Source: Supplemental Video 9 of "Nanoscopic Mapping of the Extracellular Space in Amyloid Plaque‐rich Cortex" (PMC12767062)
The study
The authors use shadow imaging and single-particle tracking to examine the extracellular space, and how molecules and nanoparticles move in it, in the cortex of wild-type mice and of APP/PS1 mice, a model of Alzheimer's disease. Most tracking is done in acute brain slices.

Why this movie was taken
It is a live-animal comparison for the slice work, in a wild-type mouse. Quantum dots (Qdot 655, PEG-coated and carrying antibody fragments, about 34 nm hydrodynamic diameter) were placed on the exposed somatosensory cortex for 5 min, rinsed off, and imaged by two-photon microscopy (840 nm excitation, red emission) 20-40 µm deep. Bright signal is quantum dot emission, in greyscale; cells are not labelled. Single panel; scale bar 10 µm. Frames affected by breathing were removed and a 3-frame rolling average applied, so playback time is not continuous. The frame interval is not stated and no clock is shown. The black bands and the "movavi" mark come from video editing.

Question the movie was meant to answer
How do quantum dots move in the cortex of a living mouse, and is this comparable to their movement in slices?

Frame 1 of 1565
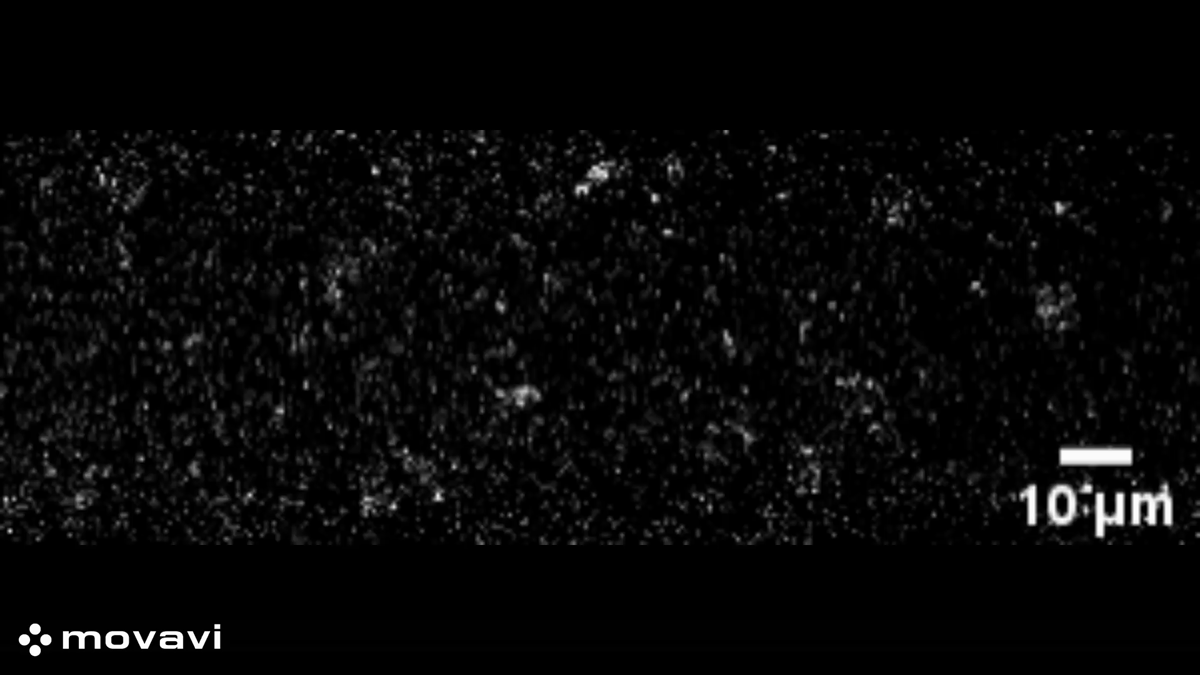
The tissue is the outermost layer of living somatosensory cortex, just beneath the pia: mostly fine axons, dendrites and astrocyte processes, with few cell bodies. Between their membranes runs the extracellular space, a continuous network of fluid and matrix. Other work puts it at roughly a fifth of brain volume, with many gaps only tens to a few hundred nanometres wide. Ions, transmitters and secreted proteins spread through it mainly by diffusion, slowed by detours around cells, dead ends, matrix and binding. A 34 nm quantum dot nearly fills the narrowest gaps, so its path tests local width and obstruction. Here blood flow, pulsation and an intact fluid supply also act, which a slice lacks.

Some quantum dots have apparently crossed the pial surface and entered the upper cortex, since scattered emission stands out as compact spots and irregular patches several micrometres across. Those patches are far larger than one particle; they probably contain several dots held close together, or one dot smeared by movement across the averaged frames. Much of the fine speckle is likely detector noise. The unlabelled cells remain invisible, so whether a dot lies between cells, on a membrane or inside a cell is unknown, and one frame cannot separate mobile from trapped dots.

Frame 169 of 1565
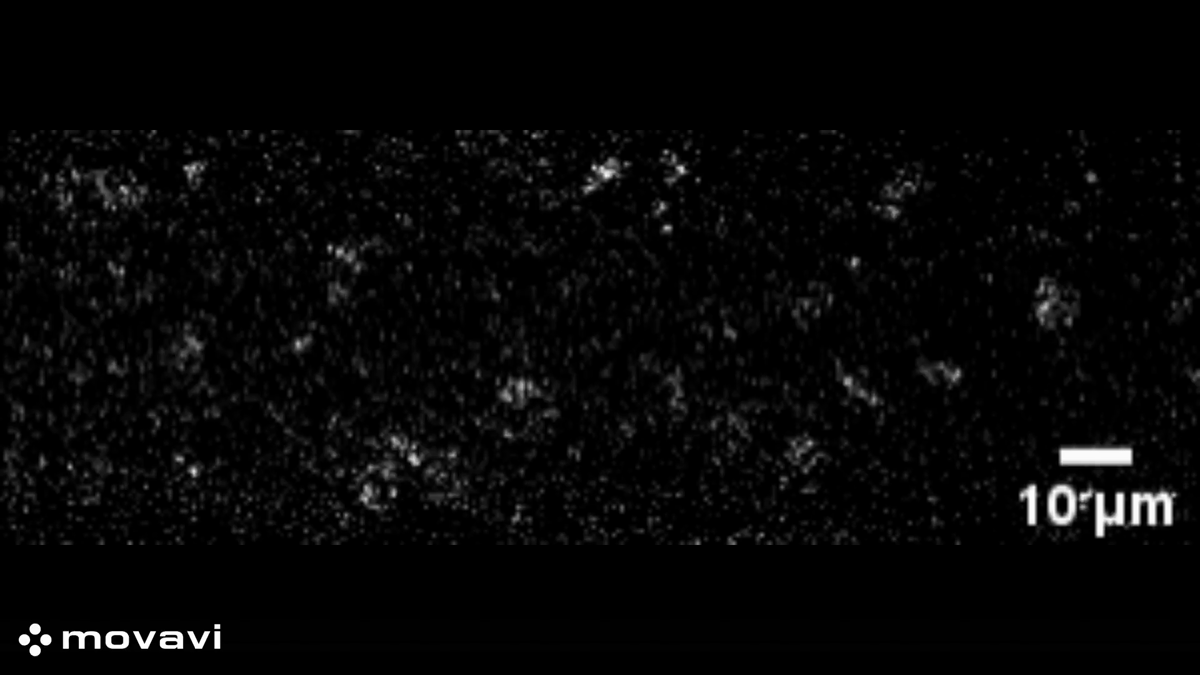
Much of the quantum dot population appears held in place or confined to small territories rather than spreading freely through the upper cortex. The main patches keep their positions to within a couple of micrometres while the bright points inside them keep rearranging. That persistence weakens the earlier idea of a single dot smeared in passing, although a dot roaming within a confined pocket still fits. Local movement, dot blinking, small focus shifts and noise could all contribute to the changing texture.

One cluster, about 15 µm across, repeatedly shows broken, ring-like outlines, the clearest about 5 µm wide. Dots may be lining an unlabelled cell or small vessel, or sitting in vesicles after uptake by a phagocyte; out-of-focus emission could also form rings.

A few sites become clearer, including an elongated patch and a small compact spot, so some dots may have moved into the focal plane. No spot shows a clear long-range path, but fast dots could be missed by this averaging and sampling.

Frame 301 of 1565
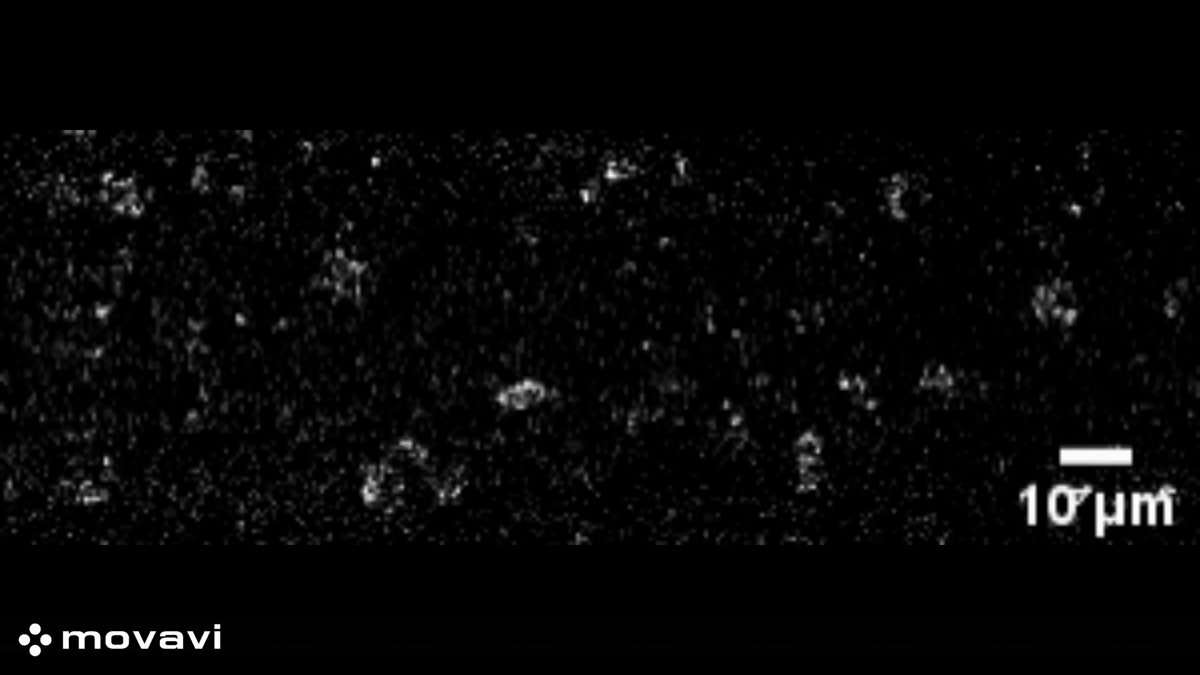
The quantum dots seem to split into two behaviours: many stay confined at fixed sites, while others are seen only briefly. The main patches hold their positions, so slow tissue drift is small here and cannot account for the rearrangement inside them. Much of that rearrangement is probably photon noise, because few photons reach each view and the patches look steadier when the whole interval is averaged. One site draws out into a beaded chain about 8 µm long, and the central patch goes from a compact bar to a small oval outline. Dots exploring a local pocket of extracellular space, or held on a membrane that wobbles or blinks in and out of view, would both look like this.

Between the patches, compact spots come and go without a traceable path. One lasts through most of the interval and is gone by its end. Such dots could be diffusing through the thin focal plane or blinking; some are probably noise.

The 5 µm ring noted earlier often looks like separate clumps around a dark gap in single views, yet a broken ring about 5-6 µm wide remains in the interval's average. Dots held at fixed places around or inside an unlabelled cell would fit, though nothing here labels cells.

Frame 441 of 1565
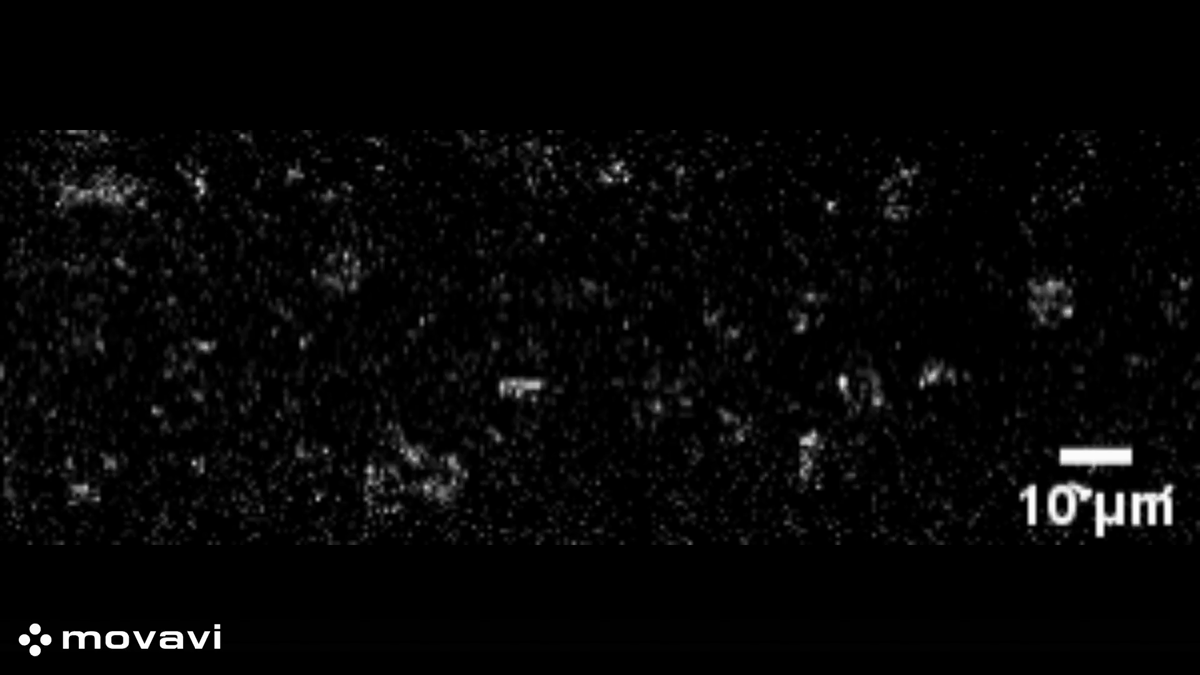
The confined quantum dots still stay where they are: over this interval no site visibly spreads, merges with a neighbour or feeds a traceable stream of dots into the surrounding cortex. The central patch changes from an oval outline to a compact mass and then to a thin bar about 6 µm long, much like its earlier form, with no net escape.

Part of the last change is breathing. In the unprocessed version of this recording, each breath displaces the tissue for one or two acquired frames, about every 14 frames. The fully displaced frames were removed here, but partly displaced ones remain and briefly blend another depth into the view. One falls at the end of this interval, when the lower cluster suddenly looks more continuous, so that change need not mean new arrivals.

Several patches share a span of roughly 5-6 µm. Pulsation smearing nearly fixed dots is an unlikely cause, because a compact spot near the lower left stays about 1.5 µm wide over the same interval. Patch width still should not be read as the width of an extracellular gap; those are mostly tens to several hundred nanometres wide [PMC10242443]. Small spots between patches still appear too briefly to follow.

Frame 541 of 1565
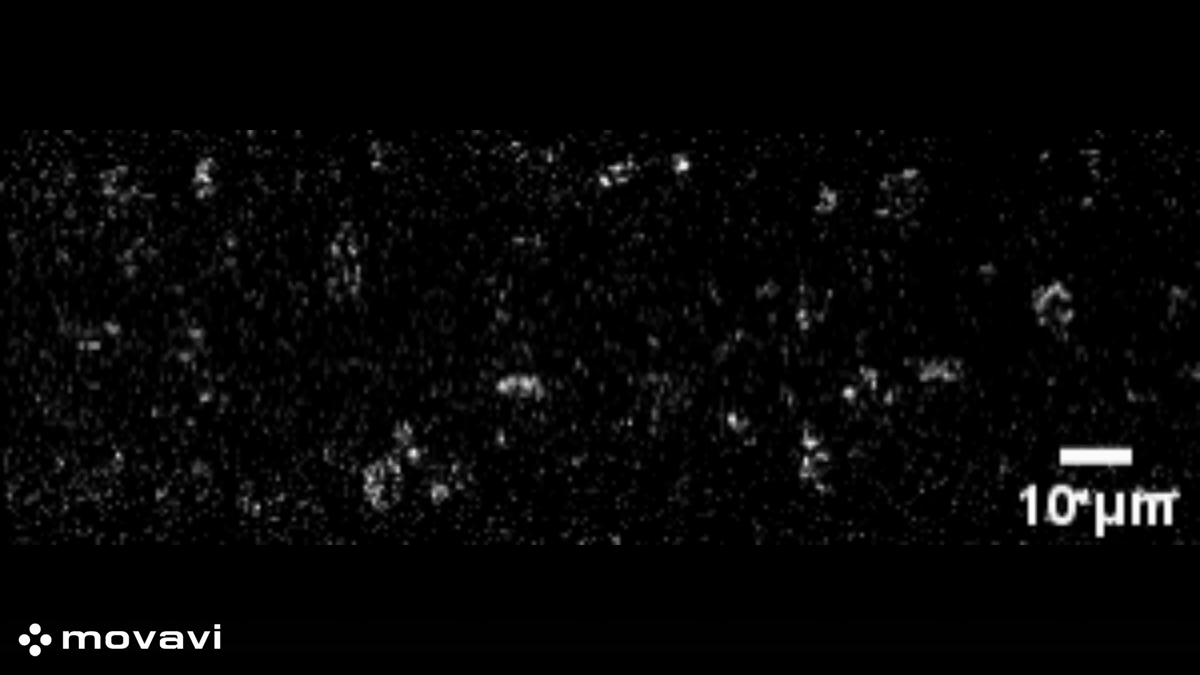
The confined quantum dots remain held in the upper cortex, and some fainter ones now appear confined too. A dim pair of spots in the neuropil between the larger patches flickers and shifts, but stays within about 2-3 µm throughout. This corrects my earlier reading that the small spots between patches were all too brief to follow: some are dim dots that stay local, perhaps blinking or moving slightly in depth.

In single views the lower cluster's roughly 5 µm ring breaks into a crescent and becomes oval, but averaged over the interval it is a steady ring. The far-right and upper-left patches also average to rounded or elongated outlines studded with small bright points. Such beaded outlines are hard to get from one defocused dot, since two-photon excitation at this shallow depth gives little light outside the focal plane [PMC6984806]. Several dots held on or inside cell-sized structures fit better. In other work, microglia take up quantum dots of this kind within an hour in culture [PMC3292839], but no cell is labelled here, so this is a guess. The central bar barely moves, and no patch visibly releases dots into the surrounding extracellular space.

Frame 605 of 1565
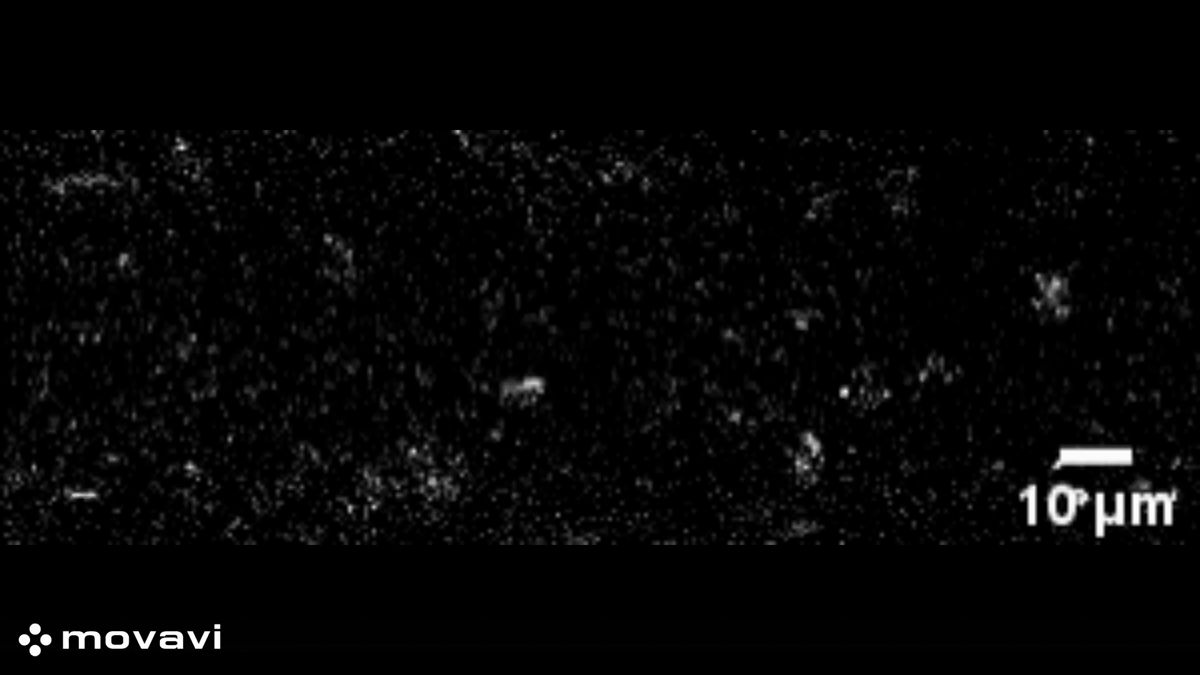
The confined quantum dots have probably not left their sites; a breath has carried the living cortex to another depth beneath the focal plane. Most patches hold their positions and brightness for nearly the whole interval. Only at the end do many distant sites dim together and the lower cluster's ring dissolve into diffuse speckle. Diffusion, release or uptake would not be expected to act on so many separate sites at once. The dimming spans only three successive views, as expected if one displaced frame passed through the 3-frame average. In the unprocessed recording, that frame falls where the next regular breath is due and was evidently not removed.

A milder version occurred earlier in the interval, about one breathing cycle before: several upper patches faded while the lower ones held, a short arc appeared near the lower left and a faint streak near the upper left, and then the usual pattern largely returned. Both marks are back now, the lower one as a thin line about 4 µm long. Dots held at another depth and brought repeatedly into focus fit this better than new arrivals.

The central bar and two sites farther right remain visible. The image is scanned line by line, so a breath can disturb some lines more than others; dots spread over several depths would also stay in view.

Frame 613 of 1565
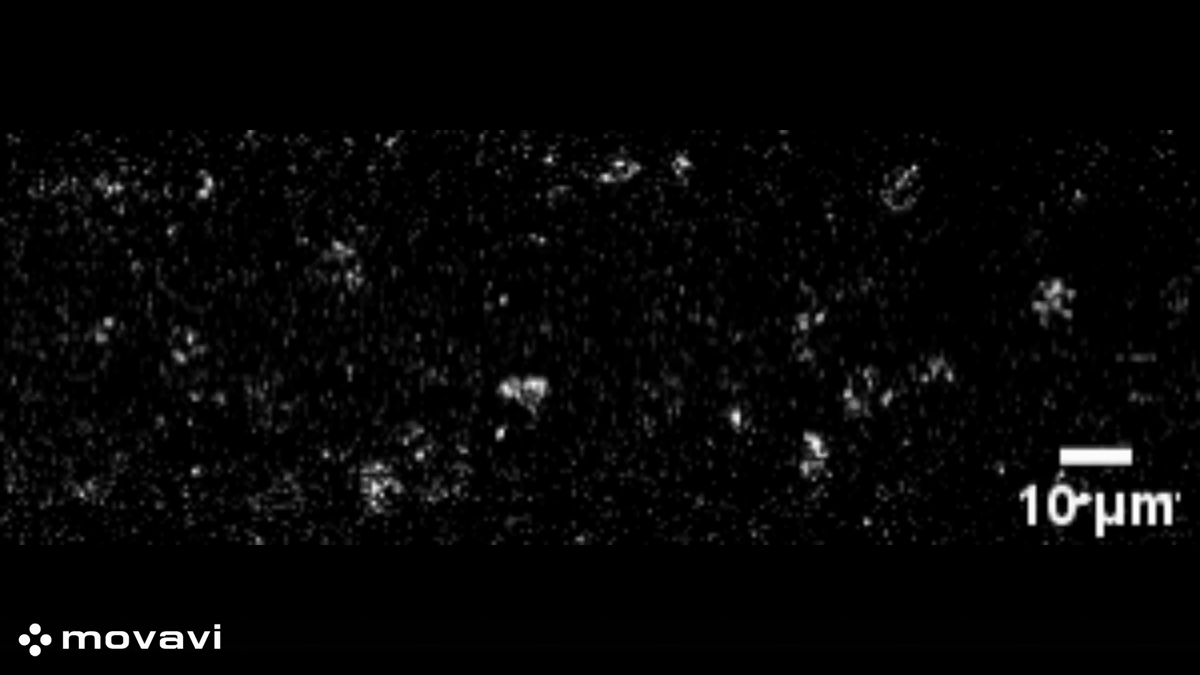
The living cortex settles back after the breath, carrying the held quantum dots into focus again. Many distant sites brighten together within about four frames, at their old positions, while the thin line at the lower left fades and the streak near the upper left gives way to separate spots. This opposite, coordinated exchange strengthens the depth-shift reading: blinking would not synchronise separate sites, and dots that had diffused away would be unlikely to regain the same places. So rapid a return is what one displaced frame leaving the 3-frame average would give, so the displacement itself was brief. Its place in the regular sequence of breaths points to breathing rather than a pulse of blood volume.

The central patch broadens from a bar into two lobes as its neighbours return, so its earlier changes of shape need not mean dots rearranging in a pocket; depth and photon noise can explain much of them. The lower cluster recovers incompletely, chiefly as one clump about 5-6 µm across, so its dots may span several depths. No dot visibly travels between sites.

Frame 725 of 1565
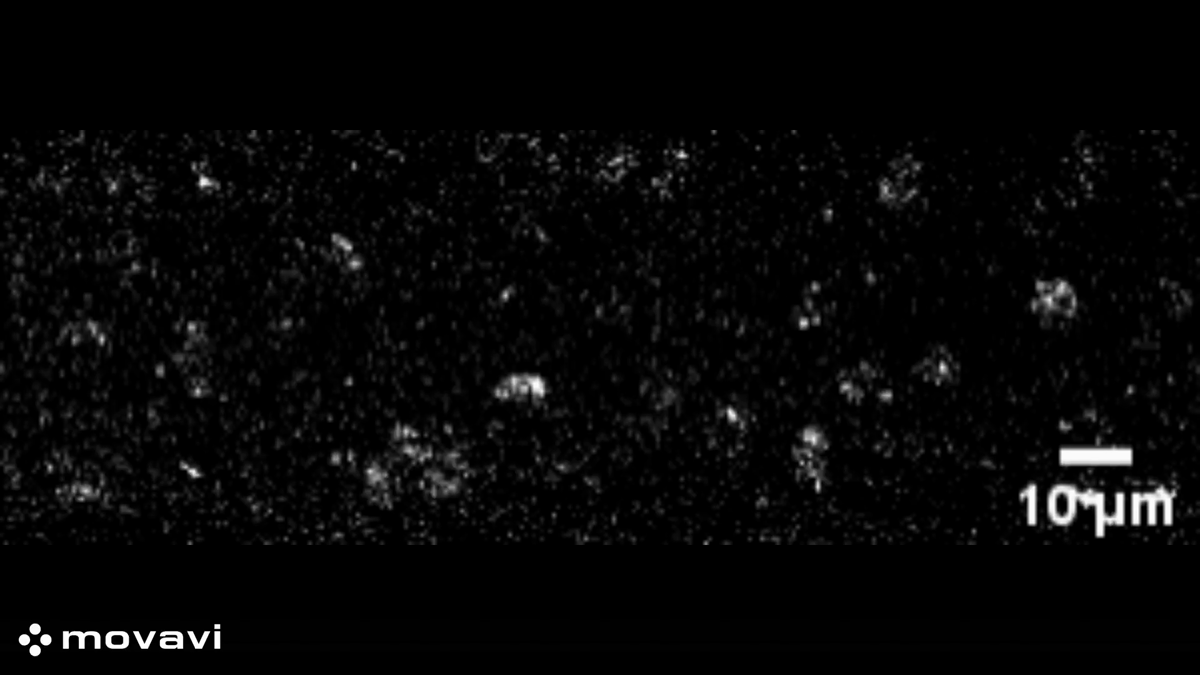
The quantum dots remain held in the upper cortex, while another breath probably shifts the tissue mildly near the end. For most of the interval every main patch keeps its place, and the lower cluster settles into three separate clumps. At the end, several sites change together. The upper-left patch narrows to a short streak and the lower-left spot draws out into a line about 3 µm long, while the top-edge patch and the lower cluster's left clump soften and its right clump strengthens. This coincides with the next breaths in the regular sequence, from which only a partly displaced frame was left in, so some sites sharpening as others blur fits tissue displacement better than dots escaping.

A compact spot just above the central patch, little more than 1 µm wide, stays within about a micrometre throughout, so tight confinement is not limited to the large patches. It again argues against pulsation or blur widening single dots to 5-6 µm, since shared motion should widen this spot too; several dots per patch seem likelier. Another spot, just below the central patch, fades without a path, so blinking, depth change and diffusion away remain possible.

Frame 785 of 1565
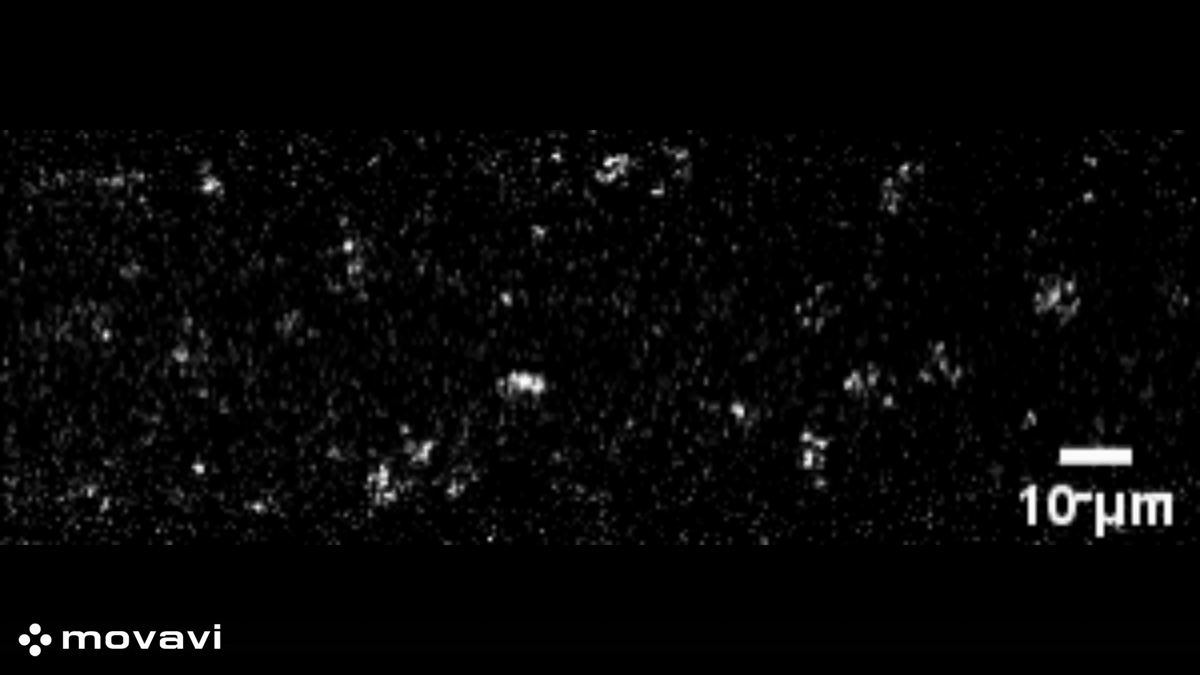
The held quantum dots stay at their sites while the next breath briefly shifts the living cortex. Early on, the top-edge patch sharpens again and the lower-left line contracts to a compact spot, undoing the change that ended the last interval. One breathing cycle later, the top-edge patches dim for about three views while the lower cluster's right clump broadens, much as before; then the top patches recover. Returning to the same pattern at the breathing interval fits tissue moving back and forth better than dots escaping and being replaced. The dimming is strongest along the top because a breath during line-by-line scanning reaches only some lines of the frame kept here, so it need not mean that the cortex flexes unevenly.

The lower cluster's three clumps, roughly 6-7 µm apart, keep their places as their brightness and width change. They look like separate holding sites, which makes dots lining one large cell or vessel less likely for the cluster as a whole. The tight spot above the central patch also persists, with varying brightness. No dots visibly pass between sites, but this does not show whether local pockets of extracellular space, membrane binding or uptake holds them.

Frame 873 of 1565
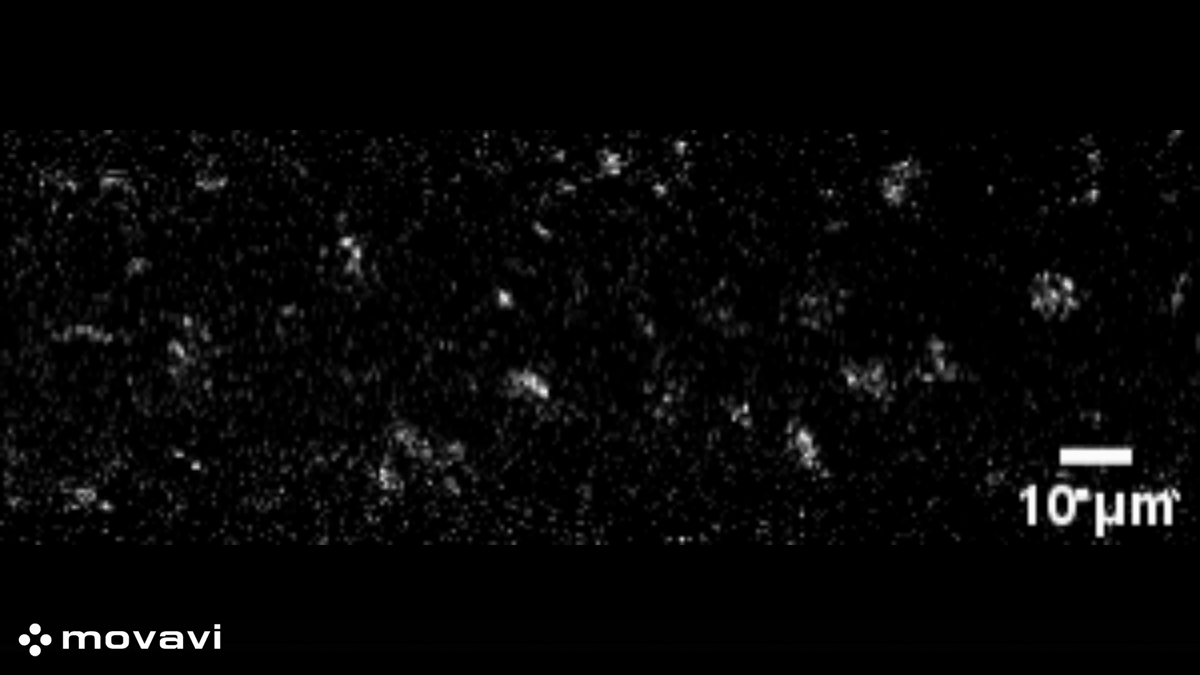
The quantum dots remain held in the living cortex, and late in the interval another breath shifts the tissue around them. For most of it, the main patches keep their places. Near the left edge, a dim, arched patch becomes a thin line about 7 µm long, which is still there, though weaker, at the end. Because it forms where emission was already present, dots held there and seen at changing depth fit better than dots arriving along a path, although movement along a narrow extracellular channel remains possible. Other patches near this edge look drawn out the same way, so its direction may partly come from the scanning.

At the end, the central patch, the patch to its lower right and part of the lower cluster all stretch along a similar diagonal, while the lower cluster dims. A shared direction is expected when tissue moves while the image is being scanned line by line, and the frame involved is disturbed mainly in its lower lines, just before a breath that was removed. The round patch at far right changes little because it was scanned earlier. The tight spot above the central patch brightens but stays within about 1 µm.

